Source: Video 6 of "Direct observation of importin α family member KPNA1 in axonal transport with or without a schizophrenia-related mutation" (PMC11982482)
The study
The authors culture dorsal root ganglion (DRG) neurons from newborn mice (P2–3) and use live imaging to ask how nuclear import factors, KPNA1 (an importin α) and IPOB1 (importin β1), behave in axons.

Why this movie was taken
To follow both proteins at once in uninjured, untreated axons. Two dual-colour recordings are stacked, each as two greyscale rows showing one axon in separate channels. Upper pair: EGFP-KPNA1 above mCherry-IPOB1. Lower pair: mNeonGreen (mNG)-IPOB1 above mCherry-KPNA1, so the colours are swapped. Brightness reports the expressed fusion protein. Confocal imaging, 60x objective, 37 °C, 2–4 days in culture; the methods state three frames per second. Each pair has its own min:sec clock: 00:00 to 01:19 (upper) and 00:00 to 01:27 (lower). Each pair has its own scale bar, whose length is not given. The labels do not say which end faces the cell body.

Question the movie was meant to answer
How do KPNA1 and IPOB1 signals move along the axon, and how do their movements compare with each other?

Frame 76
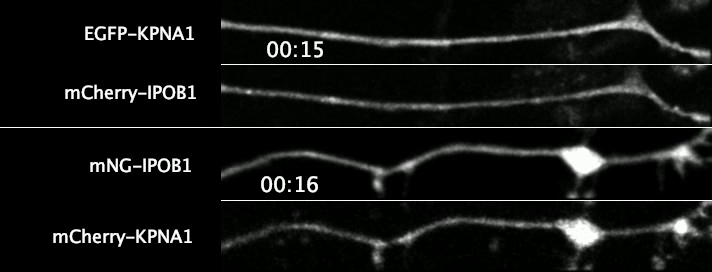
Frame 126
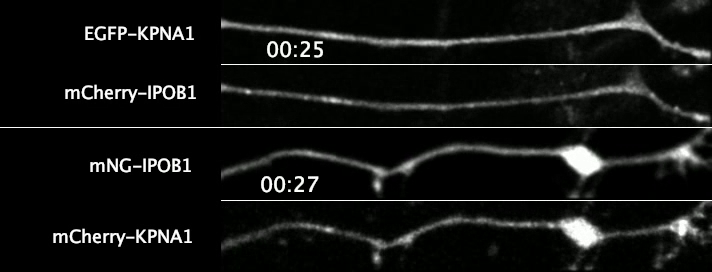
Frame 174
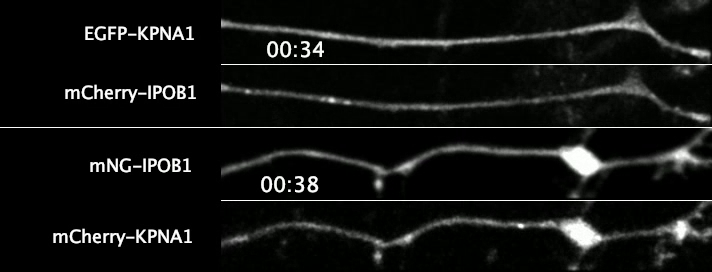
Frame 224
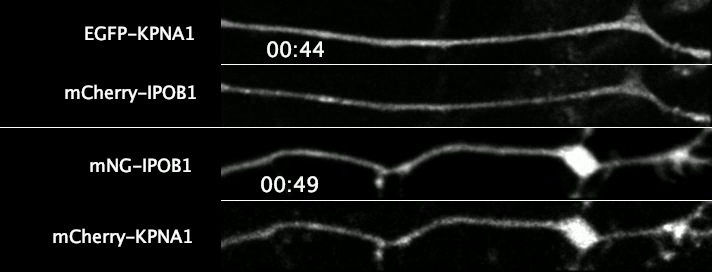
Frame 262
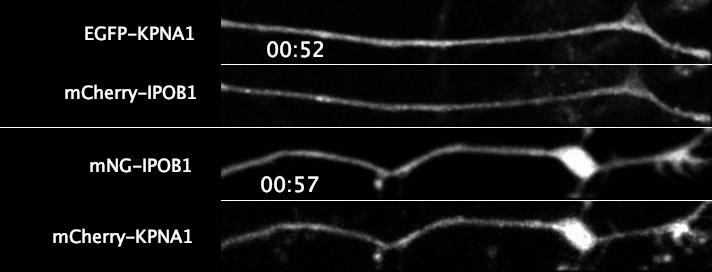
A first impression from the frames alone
A KPNA1-rich carrier makes a long fast run without a matching IPOB1 spot. Seen: a compact KPNA1 spot passes the side branch, nears the swelling, and a matching spot appears beyond it and reaches the fan. IPOB1 has no matching peak, even on the dim shaft after the swelling. Established: importin α usually works with importin β1 in import and in injury signalling to dynein. Inference: in an uninjured axon KPNA1 may be loaded on a motor-driven carrier without stoichiometric IPOB1, perhaps through another adaptor. A dim IPOB1 share or a tag effect remains possible.

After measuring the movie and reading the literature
KPNA1 spot races along axon, little importin-beta
In one uninjured nerve fibre a bright spot of the nuclear-import protein KPNA1 races along at about 2 micrometres per second with at most a faint trace of its usual partner importin beta1, a run the source paper already draws and interprets.

Importin alpha (KPNA1) and importin beta1 (IPOB1) usually work together in nuclear import. The tests that would show KPNA1 travelling by another adaptor (a binding mutant, beta1 knockdown, an organelle marker in this axon) cannot be run on this movie. What can be judged is one run in one axon.

Up to the swelling it is clear. A compact mCherry-KPNA1 spot moves at 2.0 µm/s by the printed clock, roughly doubling local brightness. mNG-IPOB1 on the same path is 3.0% of shaft level, upper limit 5.1%. The measure recovers an added 5% spot and finds a real moving IPOB1 signal. However, 3.0% exceeds time-shifted nulls (p=0.010). Across 12 KPNA1 segments from this axon, IPOB1 stayed within the null in 9 and exceeded it in 3. The safe statement is 'little IPOB1', not 'none'; bleed-through was not tested.

Passage through the swelling is inferred. A bright spot emerges at a time that fits one carrier, but the exit edge had brightened before the runner arrived, so a second spot could have left. Beyond it the speed is 1.4 µm/s, and a spot turns back from near the fan.

The speed suggests motor transport. The paper proposes late endosomes or lysosomes: KPNA1 stops with Ciliobrevin D and co-migrates with Rab7a in over half of tracks. For this spot both organelle and motor are untested, and the paper calls uniform-speed KPNA1 tracks rare.

The main rival is the tag. In the swapped-tag axon, the movers are mCherry-IPOB1, 20-33% of shaft, while EGFP-KPNA1 rises 2-7% (4 segments). In both axons bright carriers follow mCherry, which stays fluorescent in lysosomes and can be cleaved off. Against a pure artefact, mCherry alone forms no mobile puncta, green KPNA1 puncta exist, and antibody and PLA data show weak axonal association.

The finding is not new. Fig. 4A is this axon, and its trajectories draw this run, through the swelling, as KPNA1 only. Fig. 4B gives about 25% co-migration, Fig. S4A shows velocities near 2 µm/s, and the Discussion and Fig. 7 state beta1-independent movement. What remains is technical: a detection limit, doubt about the swelling crossing, and the tag caution. An acid-stable green tag plus a Rab7a marker would decide.

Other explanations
1) Tag effect, about 35%: in both S6 axons the clear movers are the mCherry channel, whichever protein carries it. mCherry fluorescence persists in lysosomes and can be cleaved from its partner (PMC3931630), so a red-only lysosome is possible. Against: mCherry alone forms no mobile puncta; Venus- and EGFP-KPNA1 puncta exist in S9; antibody and PLA data need no tag. The green channels do detect small spots, so it is not simple blindness.
2) Small IPOB1 share, about 30%: supported by p=0.010 on the main run and 3 of 12 segments; bleed-through could give the same trace and was not tested. Display scaling prevents molecule ratios.
3) Different spots before and after the swelling, about 35%: raised from the earlier 15% because the exit edge brightened before arrival.
4) Drift, noise or repeated frames: rejected; the track crosses immobile features and frames were deduplicated.
5) Axoplasm bulge: unlikely here because IPOB1 would rise with KPNA1, as it does in another moving feature (13-26% in both). Resting profiles of the two channels agree closely (r=0.95), so both follow axon thickness.
Rivals 1-3 can overlap, so these do not sum to one.

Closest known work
PMC11982482 (source; opened): nearest; same axon, run and conclusion. Left over here: only a detection limit, the faint above-null IPOB1, the doubt about passage through the swelling, and the tag caution.
PMC4508522 (review; passages opened): proposes importin alpha with cargo on dynein from synapses, beta joining later; its axonal scheme has both, with no live axonal carrier.
PMC3931630 (passages opened): mCherry persistence and cleavage in lysosomes; not importins or axons.
PMC2718615 (abstract only): dynein-importin injury signals, modelling.

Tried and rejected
A first aligned average gave IPOB1 5.8% of shaft (z=4.3); the track sat about 3 px off its peak because the tracker ridge was clipped, so local-flank contrast replaced it and gave 3.0%. That lower value is still above null (p=0.010). The earlier statement that no second spot waited at the exit is withdrawn: edge brightness contradicts it. A leftward KPNA1 run that seemed to coincide with the moving IPOB1 signal had -0.8% IPOB1 on its own path. A check failed on a scale-bar crop and was rerun as a check. S7 and S9 kymographs were read only by eye. Direction cannot be assigned.

